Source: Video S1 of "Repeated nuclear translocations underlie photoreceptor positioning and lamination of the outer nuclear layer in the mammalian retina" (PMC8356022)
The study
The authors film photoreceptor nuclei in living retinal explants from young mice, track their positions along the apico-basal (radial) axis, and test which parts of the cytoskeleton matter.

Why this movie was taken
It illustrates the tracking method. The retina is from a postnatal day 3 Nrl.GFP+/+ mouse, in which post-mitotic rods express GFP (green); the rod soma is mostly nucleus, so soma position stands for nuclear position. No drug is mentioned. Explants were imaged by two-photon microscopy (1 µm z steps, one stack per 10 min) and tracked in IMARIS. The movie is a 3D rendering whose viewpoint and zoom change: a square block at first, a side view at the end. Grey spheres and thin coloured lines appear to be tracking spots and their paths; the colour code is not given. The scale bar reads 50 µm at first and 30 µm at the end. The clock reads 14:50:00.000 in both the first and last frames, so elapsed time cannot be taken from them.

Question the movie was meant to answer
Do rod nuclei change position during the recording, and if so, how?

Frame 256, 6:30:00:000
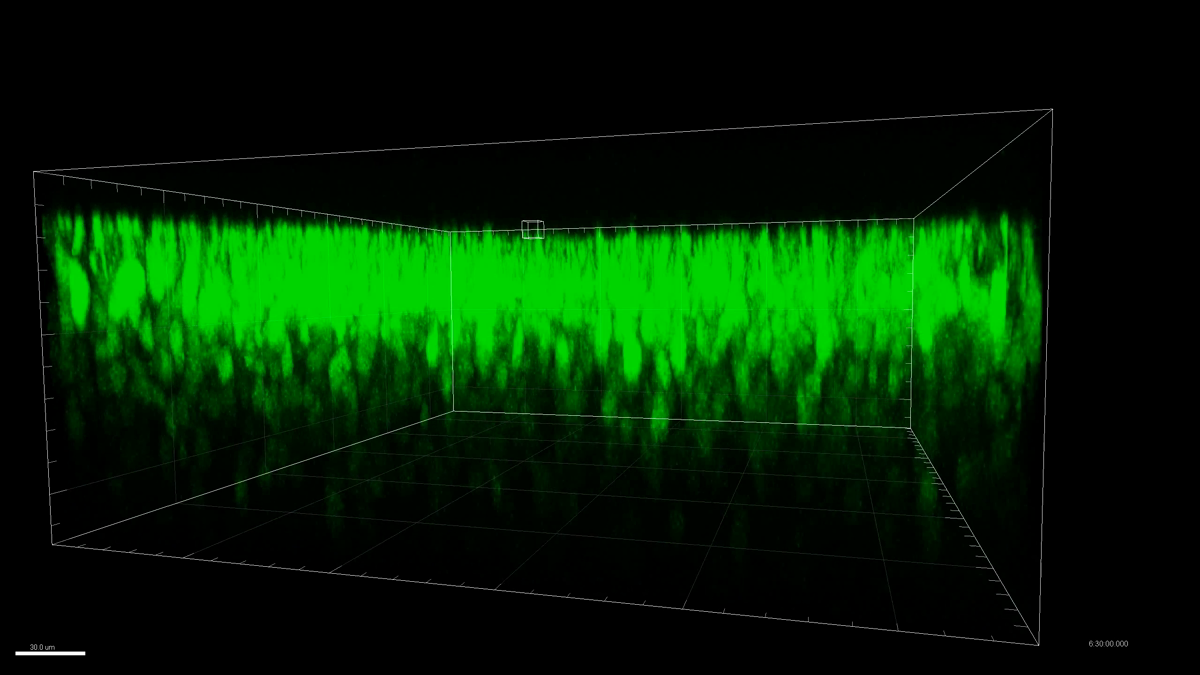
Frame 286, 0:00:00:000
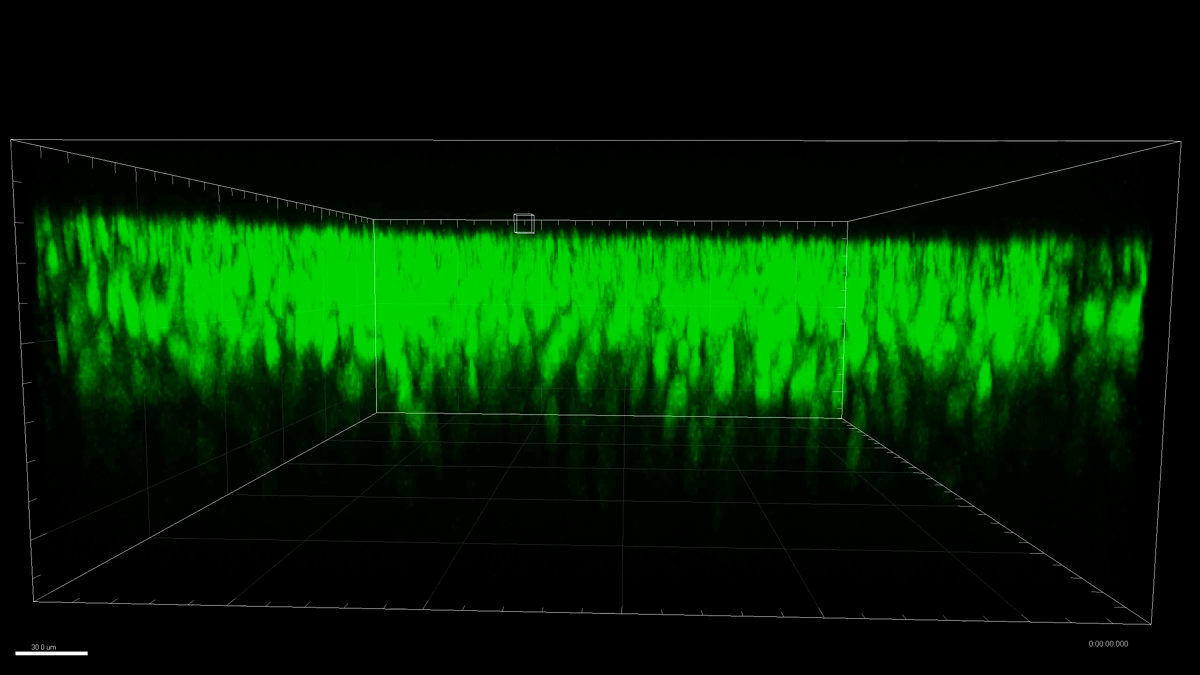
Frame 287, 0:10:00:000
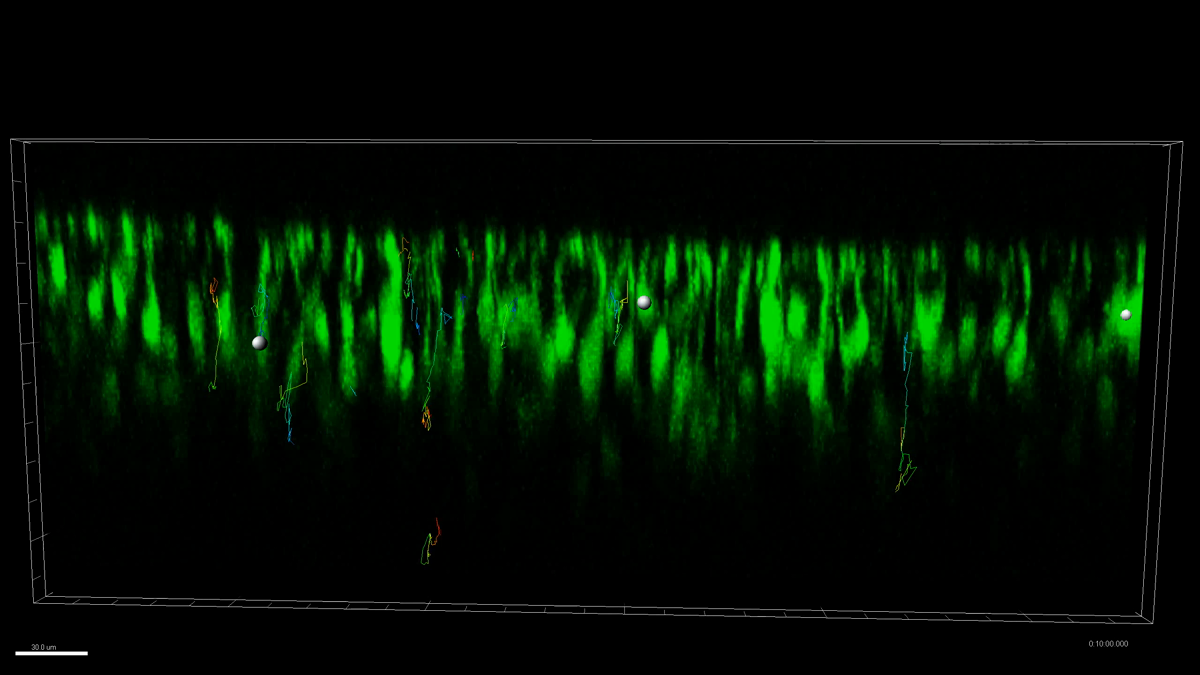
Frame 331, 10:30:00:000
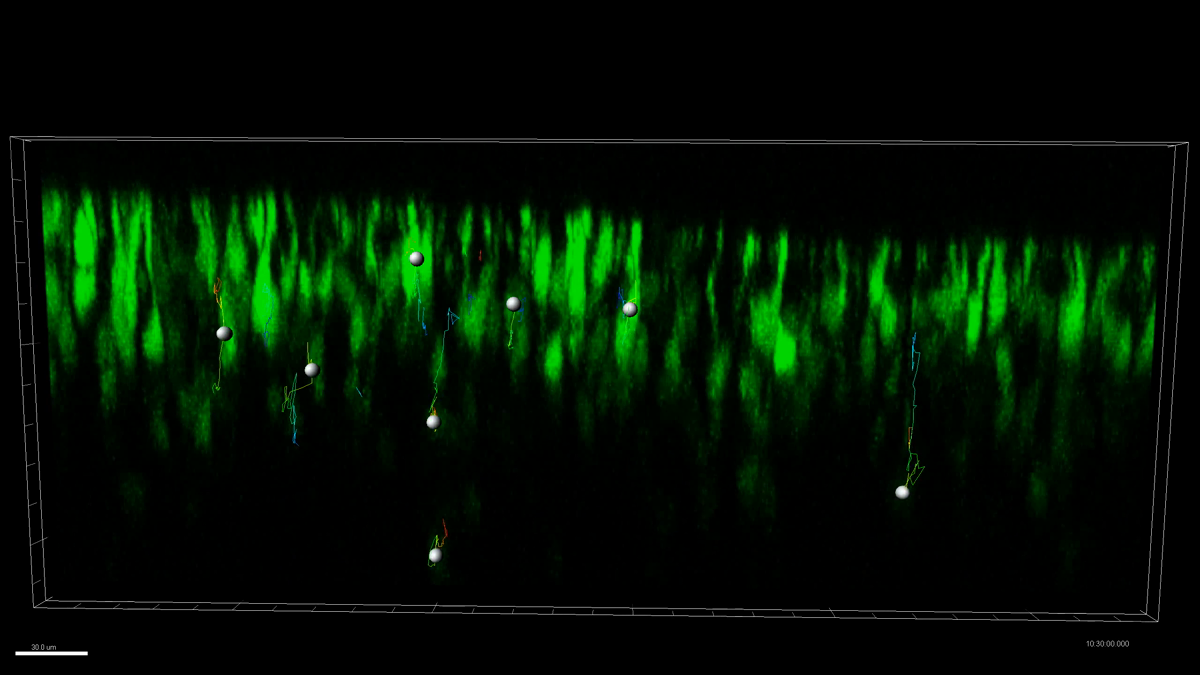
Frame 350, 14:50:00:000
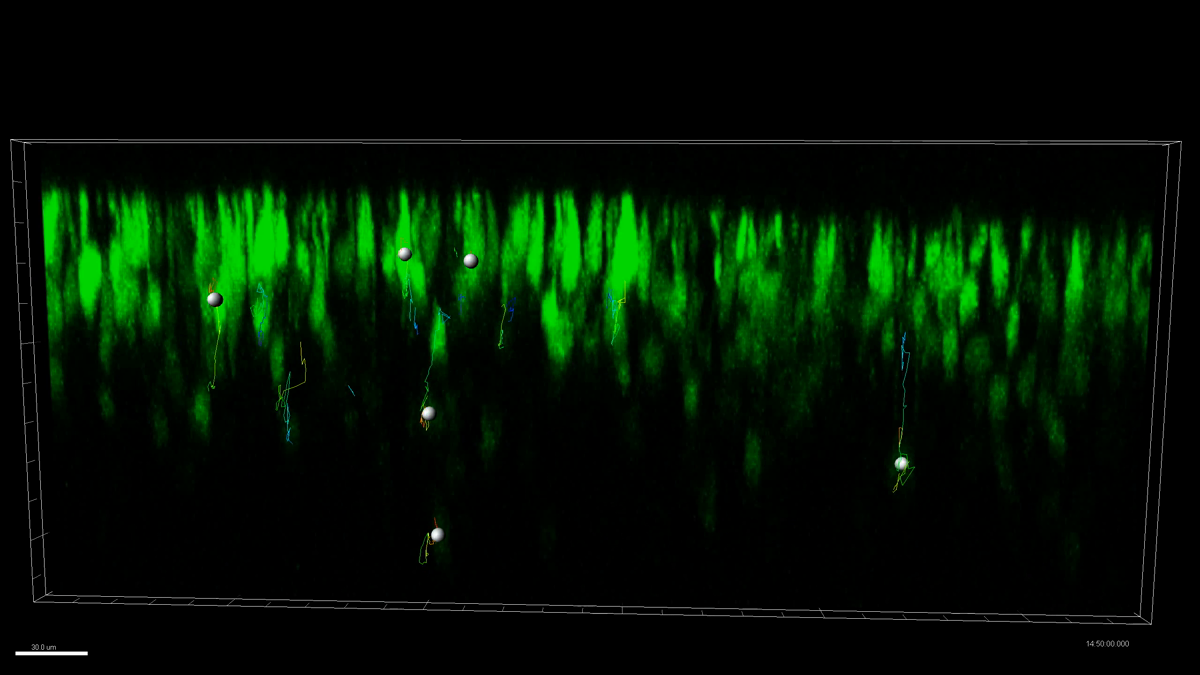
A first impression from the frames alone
A rod nucleus leaves the band and parks basally for hours. After its run the central nucleus stays within a few micrometres of its new depth to 14:50, while the far-side nucleus, after a similar run, climbs back and then slips. The parked nucleus makes a tight tangle of short vertical strokes, as if held at one depth with jitter. The same basal excursion can thus be followed by return or by prolonged arrest. Inference: an arrested rod may simply be waiting for its next apical step, or may risk ending up displaced in inner layers.

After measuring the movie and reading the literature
A rod nucleus pauses deep; its identity uncertain
In one of one tracks examined, a marker on a sinking rod nucleus stays near one depth for 4.7 hours until filming stops, but it may have passed to a dimmer neighbouring cell at a one-frame gap, and the source paper already describes pauses of this kind.

Two things could not be settled: whether the same cell made the run and the pause, and whether it would have returned after filming stopped. The claim kept is narrow: in 1 of 1 track, a marker stayed near one depth for 4.7 hours.

In the young mouse retina, rod nuclei drift slowly inward and are pulled back outward in fast dynein-driven steps. The flagged marker sits about 40 µm below the apical GFP edge until 5:30, then sinks to about 69 µm at 7:50 and 95 µm by 10:50. Parking thus starts nearly three hours after the first flagged frame. From 10:10 to 14:50 its box depth has SD 2.4 µm and range 10.5 µm. Meanwhile the apical edge moves by about 18 µm, and the small strokes are partly shared with the deeper spot below it (r=0.67), though only weakly with the far-side spot (r=0.24). The jitter is not evidence of an active hold.

Identity is the larger problem. Up to 9:40 the marker touches a bright spindle; at 10:00 it is missing; at 10:10 it lies on a dim blob while the spindle moves apically. The far-side nucleus, used as the contrast, has a similar gap and jump. So 2 of 2 tracks inspected are ambiguous. Against a swap, the marker was already on dim signal at 8:10-8:50 and a faint deep peak exists at 9:00.

Waiting is the simplest reading, but counts cut both ways. In Video S5, one deep hold (about 72 µm, 3 h) ends in a rapid return. In Video S3, the rod only rises slowly by about 11 µm. In this movie 0 of 4 deep spots completes a rapid return, and the deepest holds for 7 h. The authors' minimum rate of one rapid event per 50 h makes a 4.7 h wait unremarkable (inference); the rate for deep rods is unknown.

The source paper already describes the phenomenon. Its text reports intervals of little or no net movement and rapid returns from 10-108 µm. Figs 1D, 1E and S1B-D plot deep holds, returns and traces ending deep. Dwell times and return probability by depth are not reported, and four searches found none.

Verdict: an ordinary, already described pause, cut off by the end of recording and possibly stitched from two cells. Cause, eventual return and any link to displaced rods are untested. The useful point is technical: check tracks across the 10:00 gap before measuring dwell times.

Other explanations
1. Track identity swap at 9:00-10:10 (about 45%; compatible with an ordinary pause). The bright spindle turns back apically while the marker goes to a dim deep rod. For: missing spot; bright and dim objects diverge; a similar hand-over in the far-side track, 2 of 2 inspected. Against: dim signal at the spot from 8:10 to 8:50, dim peak at 9:00; the spindle may have entered the slab from another plane; the authors verified tracks manually.

2. Distinct arrest, by active hold or in a cell destined for displacement (about 10%). For: 4.7 h dwell without return; the deepest spot holds 7 h. Against: a censored wait looks the same; 1 of 1 deep hold in S5 ends in return; step jitter is partly local shared motion.

3. Constant depth produced by upward tissue drift cancelling continued basal motion (about 15% as the whole explanation). For: the edge rises 18 µm; the spot gains about 8 µm against the deepest spot. Against: edge-relative depth is nearly flat from 10:40 (about 89-101 µm).

4. Dying or non-rod cell (under 5%). Dimness fits, but deep cells are generally dim. Not testable here.

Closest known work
PMC8356022 (opened; the source) is nearest: same retina and movement; reports pauses, deep positions and returns, and shows pause then return in one rod. Left as new: only the length of this one censored pause and the possible track swaps; neither is a biological finding.
PMC3465324 (opened, passages): cone nuclei fail to return apically when LINC complexes are disrupted; rods unaffected; no dwell times in the passages read.
PMC8861151 (search listing only, not opened): photoreceptor migration defect in Eml1 mutants; not a pause in normal rods.
Four searches found no other live dwell-time study of basal rods.

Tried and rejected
Box depth as tissue depth: rejected, the edge shifts about 18 µm. Texture cross-correlation for drift: same direction but smaller from 7:50 (mid-band about 9 µm against about 14 µm for the edge, to 14:50), so edge-relative figures carry several µm of uncertainty. Jitter as active holding: weakened by steps shared with the spot below. Far-side nucleus as secure "returning" control: rejected. S5's second hold as a basal hold: dropped, at about 43 µm it is inside the band. First kymograph and drift scripts failed on a file error and were redone. My linker joined different left-hand spots after frame 336; not used.

